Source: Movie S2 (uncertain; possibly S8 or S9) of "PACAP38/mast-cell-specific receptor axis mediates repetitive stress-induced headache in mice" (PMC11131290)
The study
The authors test whether the neuropeptide PACAP38 and the mast-cell receptor MrgprB2 have a role in headache-like behaviour after repetitive restraint stress (1 h a day for 3 days) in male mice, comparing wild-type and MrgprB2-deficient animals.

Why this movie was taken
It records the intact trigeminal ganglion of a live, anaesthetised Pirt-GCaMP3 mouse, exposed by surgery. Nearly all primary sensory neurons express GCaMP3 (green, brighter when calcium rises). Single panel, no labels, clock or scale bar. The file does not state its number: it is most likely a wild-type stressed mouse, imaged the day after the last stress, without stimulus (S2). It could instead be a wild-type (S8) or MrgprB2-deficient (S9) stressed mouse with a 0.4 g von Frey filament applied to the face after four baseline cycles. Methods give about 4.5 to 8.79 s per frame; the movie's exact interval is not stated.

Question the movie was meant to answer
Which ganglion neurons, if any, change in calcium signal during the recording, how many, and when?

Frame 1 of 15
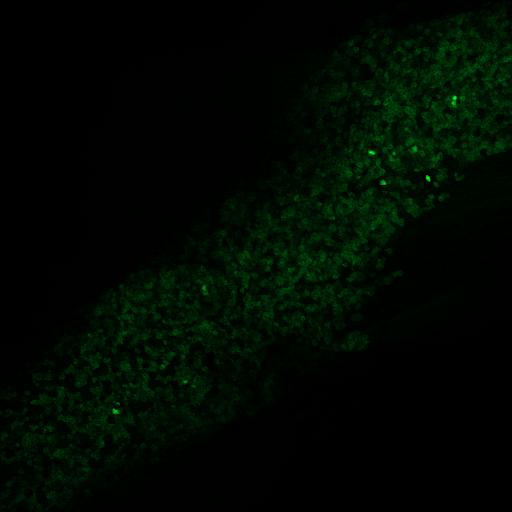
The trigeminal ganglion holds the cell bodies of sensory neurons that serve the face and cranial meninges. Each neuron sends one axon branch to the periphery and another to the brainstem. Spikes started at a peripheral ending, or in the soma itself, open voltage-gated calcium channels, and GCaMP3 reports the resulting calcium rise as brighter fluorescence, which typically fades over seconds once firing stops. The study asks whether stress raises this activity through PACAP38 acting on MrgprB2, a receptor on mast cells, whose released mediators could sensitise nearby nerve endings.

Most of the ganglion now looks quiet. Densely packed somata form a broad band with dim, fairly even GCaMP3 signal, as expected for neurons at resting calcium; the dark gaps between them are probably fibre bundles, vessels or weakly expressing cells. Roughly eight small spots or cells stand out, several clustered near one margin of the ganglion and the others scattered. They may be neurons caught firing, which without a stimulus would count as spontaneous activity, but they could also be damaged cells with persistently high calcium, strong expressers or autofluorescent material. One frame cannot separate these: transient activity should rise and fall, whereas the alternatives should stay bright.

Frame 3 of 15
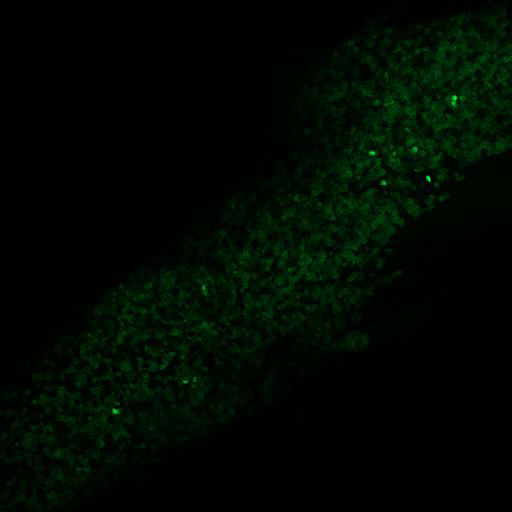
Most of the ganglion stays quiet over these two frame steps, and the packed somata keep their dim resting GCaMP3 signal. The bright cells in the cluster near one margin are still bright in the same places. If each movie frame is one acquired frame, about 9 to 18 s have passed, long enough for the calcium from a brief burst to be at least partly cleared by pumps and mitochondrial uptake. Their persistence therefore weakens the idea that they were caught in a single short discharge. It favours lastingly high calcium, strong expression or autofluorescence, although sustained firing could also hold the signal up.

Two tiny neighbouring spots in the other half of the ganglion behave differently. One, already bright at the start, gains almost half in frame 2 and then falls partly back, and in frame 3 the one beside it rises to nearly double its resting signal. The somata around them neither move nor change sharpness, so a focus shift is a poor explanation. They are probably one or two neurons with a spontaneous calcium rise, although each spot is smaller than most somata here and may be only part of a cell.

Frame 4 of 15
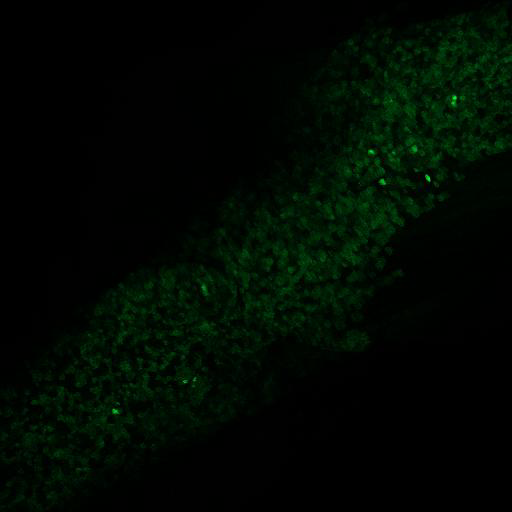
The ganglion shows no new calcium transient that can be told apart from movement. One already bright cell in the marginal cluster looks brighter and fuller than a frame ago, which could mean that calcium is rising in that neuron. However, its neighbours shift slightly in the same direction, and many dim somata around the cluster and in the middle of the ganglion change in sharpness together. Breathing or pulse probably moved the tissue a little through the focal plane, bringing more of that cell into view. Spikes in a single neuron would brighten its soma without moving the cells around it, so I would hold this cell as a candidate until it either fades back or keeps rising.

The other bright cells persist, again fitting a lasting signal better than brief discharges. In the half away from the cluster, where the tissue holds still, both members of the tiny pair keep the signal they had a frame ago. A calcium rise that lasts more than one frame fits this, as continued firing or slow clearance would hold GCaMP3 bright for several seconds.

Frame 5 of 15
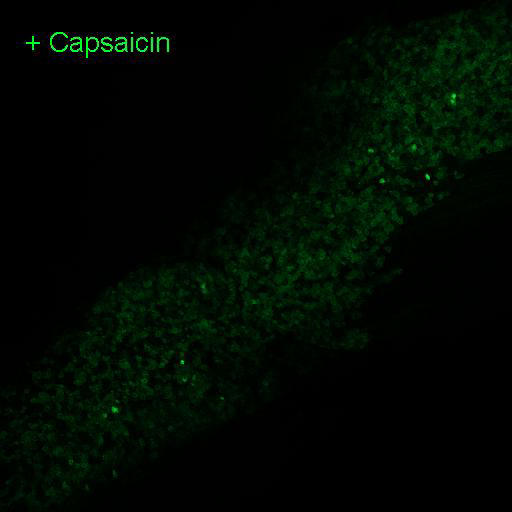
The ganglion is now being challenged with capsaicin, as the on-screen label shows, so the earlier frames were probably a pre-drug baseline and this is not the purely unstimulated or von Frey recording suggested in the background. Capsaicin opens TRPV1, a cation channel found mainly on small nociceptors. Sodium and calcium enter, the neuron fires, and GCaMP3 should brighten in its soma. The label does not say whether the drug reached the ganglion itself or the face.

About nine small spots light up together, all in the half away from the marginal cluster. The brightest, close to the tiny pair, rises roughly fourfold, one near it shows a neuron-like ring, and others lie toward mid-ganglion and the far end. No earlier frame gained more than one. Such a grouped onset suggests that a set of neurons sharing an input fired at once, probably TRPV1 nociceptors, though the touch of applying the drug could also drive them. The whole ganglion moves as the label appears, so movement weakens the case at the far end, where the texture changes most.

Bright cells in the marginal cluster dim along with the tissue around them, which supports motion as the explanation for the candidate there. The tiny pair begins to fade.

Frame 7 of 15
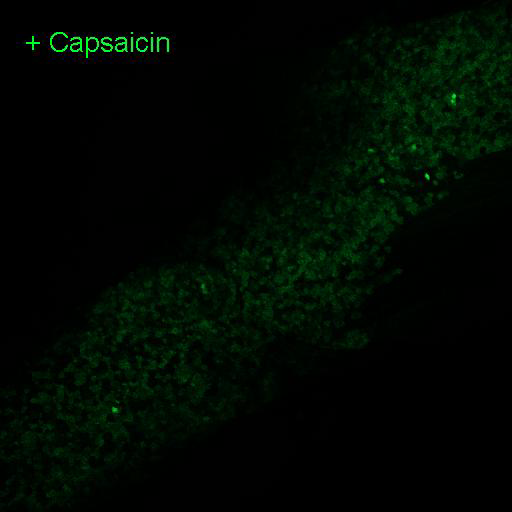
The neurons that brightened at the capsaicin label now return toward resting calcium. In the half away from the marginal cluster, the brightest new spot loses about two thirds of its rise within one frame and nearly all of it by the next, while most of the fainter ones are gone after a single frame. The long-lasting bright cell among them stays. The somata around the brightest spot hold their position and sharpness while it fades, so loss of focus is a poor explanation there. A rise in one frame and a fall over the next two fits a brief burst followed by calcium clearance, perhaps helped by desensitisation of TRPV1. Toward the far end the texture still changes as the spots vanish, so those responders are less secure.

The tiny pair that was bright before the label keeps fading too, more gradually, as calcium would if that earlier activity had ended.

One further small spot, near the ganglion edge in the same half, more than doubles in the current frame while its surroundings stay still. It may be a late responder or sporadic firing. I count about nine possible responders at the label, around four of them in fairly steady tissue. The lasting bright cells remain poor evidence of firing.

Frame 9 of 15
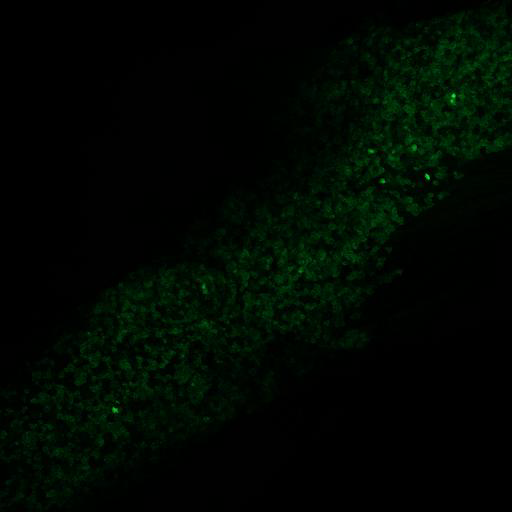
The ganglion stays near resting calcium through the rest of the labelled capsaicin period and as the label disappears, with no new wave of responding neurons. The earlier responders stay dim even while the label is still on. Their calcium signal therefore ended before the marked exposure did, which would fit a brief discharge or desensitisation of TRPV1. The label's end need not mean that the drug has left the tissue.

In dorsal root ganglion explants from mice with the same reporter, capsaicin in the bath raised calcium only after one to two minutes and for about four to seven minutes, though signals in many neurons ceased before the drug was removed [PMC7961361]. The earlier response here came faster and ended sooner. This fits impulses arriving from nerve endings better than drug soaking into the ganglion, though I am guessing.

Two small spots now brighten as the label goes, one mid-ganglion and one near the ganglion edge. The edge spot had already brightened and faded two frames earlier, so it has now risen twice. The tissue around both holds still, which makes brief firing more likely than a focus shift. In the marginal cluster the bright cells change little, with no sign of firing.

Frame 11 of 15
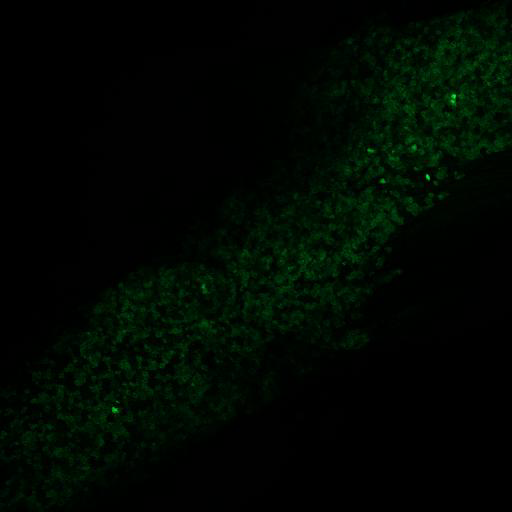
The ganglion stays near resting calcium after the capsaicin label has gone, with no delayed wave of responding neurons. The mid-ganglion spot and the twice-brightening edge spot both fade to resting signal within one frame. The somata around them stay in place and in focus, so a brief calcium rise and its clearance are the better explanation, although each was bright in only one frame at a time.

In the half away from the marginal cluster, one small soma appears as a ring for a single frame, about half again as bright as before, and is then lost. Cytosolic GCaMP3 is largely kept out of the nucleus, so a ring fits a neuron's cytoplasm better than debris. It probably fired briefly, since its neighbours do not change with it. Isolated events like these come one or two at a time, so they could be spontaneous firing as easily as a late effect of the drug.

The lasting bright cells, including the pair nearest the far end beyond the marginal cluster, change little. Their signal continues regardless of the drug label, which further favours persistent calcium, strong expression or autofluorescence over a capsaicin response.

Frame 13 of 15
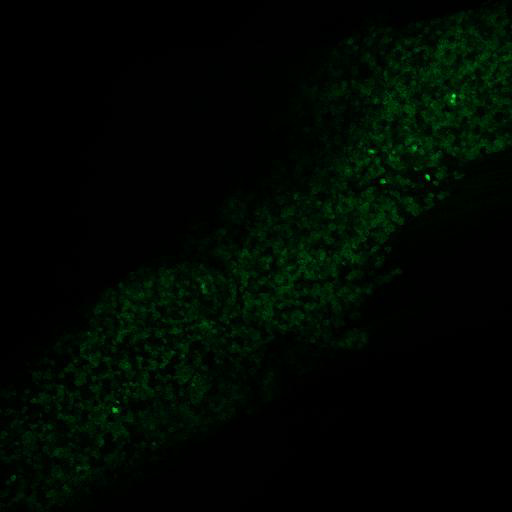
The ganglion remains near resting calcium, with no coordinated response this long after the capsaicin label, so a slow, delayed activation of many neurons looks unlikely within this recording. Scattered small events continue. In frame 12 a tiny spot appears beside one of the lasting bright cells of the marginal cluster and then weakens. It is smaller than the nearby somata and only slightly brighter than before, so it could be a sliver of a cell moving through focus as easily as a brief calcium rise. In the same frame, a soma near the lasting bright cell of the other half rises by more than half and returns to rest in the next.

At the far end of that half, a small soma brightens about fourfold in the current frame only, with a fainter brightening a little further in, where a weaker signal was already present before the label and when it appeared. The tissue around both keeps its position and texture, so these look like sporadic firing in one or two neurons, either spontaneous or a late drug effect. The next frames must show whether the signal decays as calcium is cleared. The lasting bright cells keep their signal, as before.

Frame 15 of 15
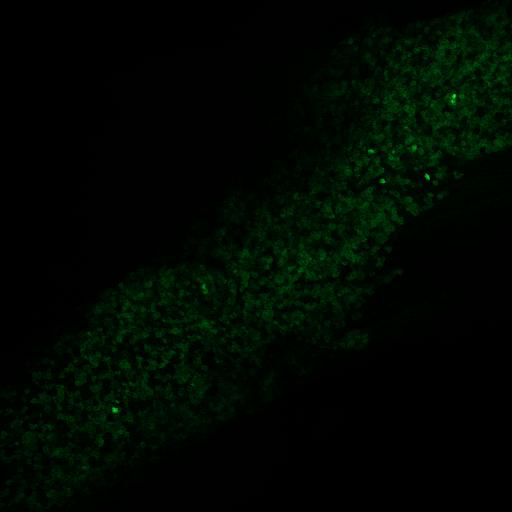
The ganglion ends the recording near resting calcium. The small soma that brightened at the far end, away from the marginal cluster, keeps roughly a quarter of its rise in the next frame and is back at rest in the last one, and the fainter brightening further in also fades. A fast rise followed by a graded decline while the neighbours stay recognisable is what one brief firing episode and calcium clearance would give, so this is among the better-supported single events.

The mid-ganglion spot that brightened as the label went off brightens again in the last frame, more weakly. A second rise at the same place, in tissue that holds still, supports a neuron that fires now and then.

The lasting bright cells, in the marginal cluster and elsewhere, change only slightly. Having outlasted the whole recording, they are probably cells with persistently high calcium, strong expression or autofluorescence.

Overall, I count about nine brief, near-simultaneous candidates when the capsaicin label appears, a few sporadic ones before and after it, and no sustained or widespread response. Without a matched control, this movie cannot link them to stress or MrgprB2.

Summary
The trigeminal ganglion houses the cell bodies of sensory neurons serving the face and meninges. When they fire, calcium enters the soma and GCaMP3 brightens, then fades as calcium is cleared. Frames 1 to 4 show mostly resting neurons plus about eight bright spots, and a tiny pair that brightens in frames 2 and 3. The capsaicin label, present from frame 5 and gone by frame 9, marks a TRPV1 challenge. About nine small spots appear together in frame 5, all in the half away from the marginal cluster, and nearly all are gone by frame 7, as expected for brief firing. Isolated brief events follow in frames 7 to 15, one to three at a time, and the ganglion otherwise ends near rest. Most of the initial bright cells persist throughout, so they are probably not short discharges. If each frame is one acquisition, the movie spans roughly 63 to 123 s. No widespread or sustained activation is visible.

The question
The movie answers this partly. About nine neurons probably change at frame 5, against none or one to three in any other frame, so the label coincides with the only grouped onset. The whole ganglion moves at that moment, which makes the far-end spots uncertain, but around four others lie in steadier tissue, and the brightest fades while its neighbours hold still. Sporadic events in steady tissue include the pair (frames 2 to 3), an edge spot (7 and 9), a mid-ganglion spot (9 and 15), a ring-shaped soma (10), one soma near a lasting bright cell (12) and a far-end soma (13). Timing does not show whether capsaicin or the touch of applying it drove the frame 5 group. The label fits neither the unstimulated nor the von Frey movie described, so genotype and stress state are unknown, and no control is shown.

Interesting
1. *Lasting bright cells, several clustered near one margin.* They could have high calcium from injury or sustained firing, strong expression, or autofluorescence. Their persistence is clear, although one dims by about a third as the tissue moves in frame 5; the cause is unknown. Blocking spikes with tetrodotoxin, imaging at a calcium-independent wavelength and staining for the injury marker ATF3 would help separate these.

2. *A tiny spot pair active before the drug.* Its members rise in frames 2 and 3 in still tissue, then fade gradually from frame 5 and reach a low level between frames 7 and 9. Spontaneous firing followed by calcium clearance fits, but the tissue movement at frame 5 may have hastened the loss. Motion-corrected volume imaging with vehicle controls would decide.

3. *A brief, local response to capsaicin.* The responders share one half of the ganglion, as neurons serving the same territory might, and fall silent while the label is still on. In dorsal root ganglion explants, bath capsaicin acts later and for minutes [PMC7961361]. Peripheral delivery, touch, desensitisation, anaesthesia or few TRPV1 neurons in view could explain the difference. Vehicle and delivery-site comparisons, a final potassium challenge and TRPV1 staining of the imaged cells would test this.

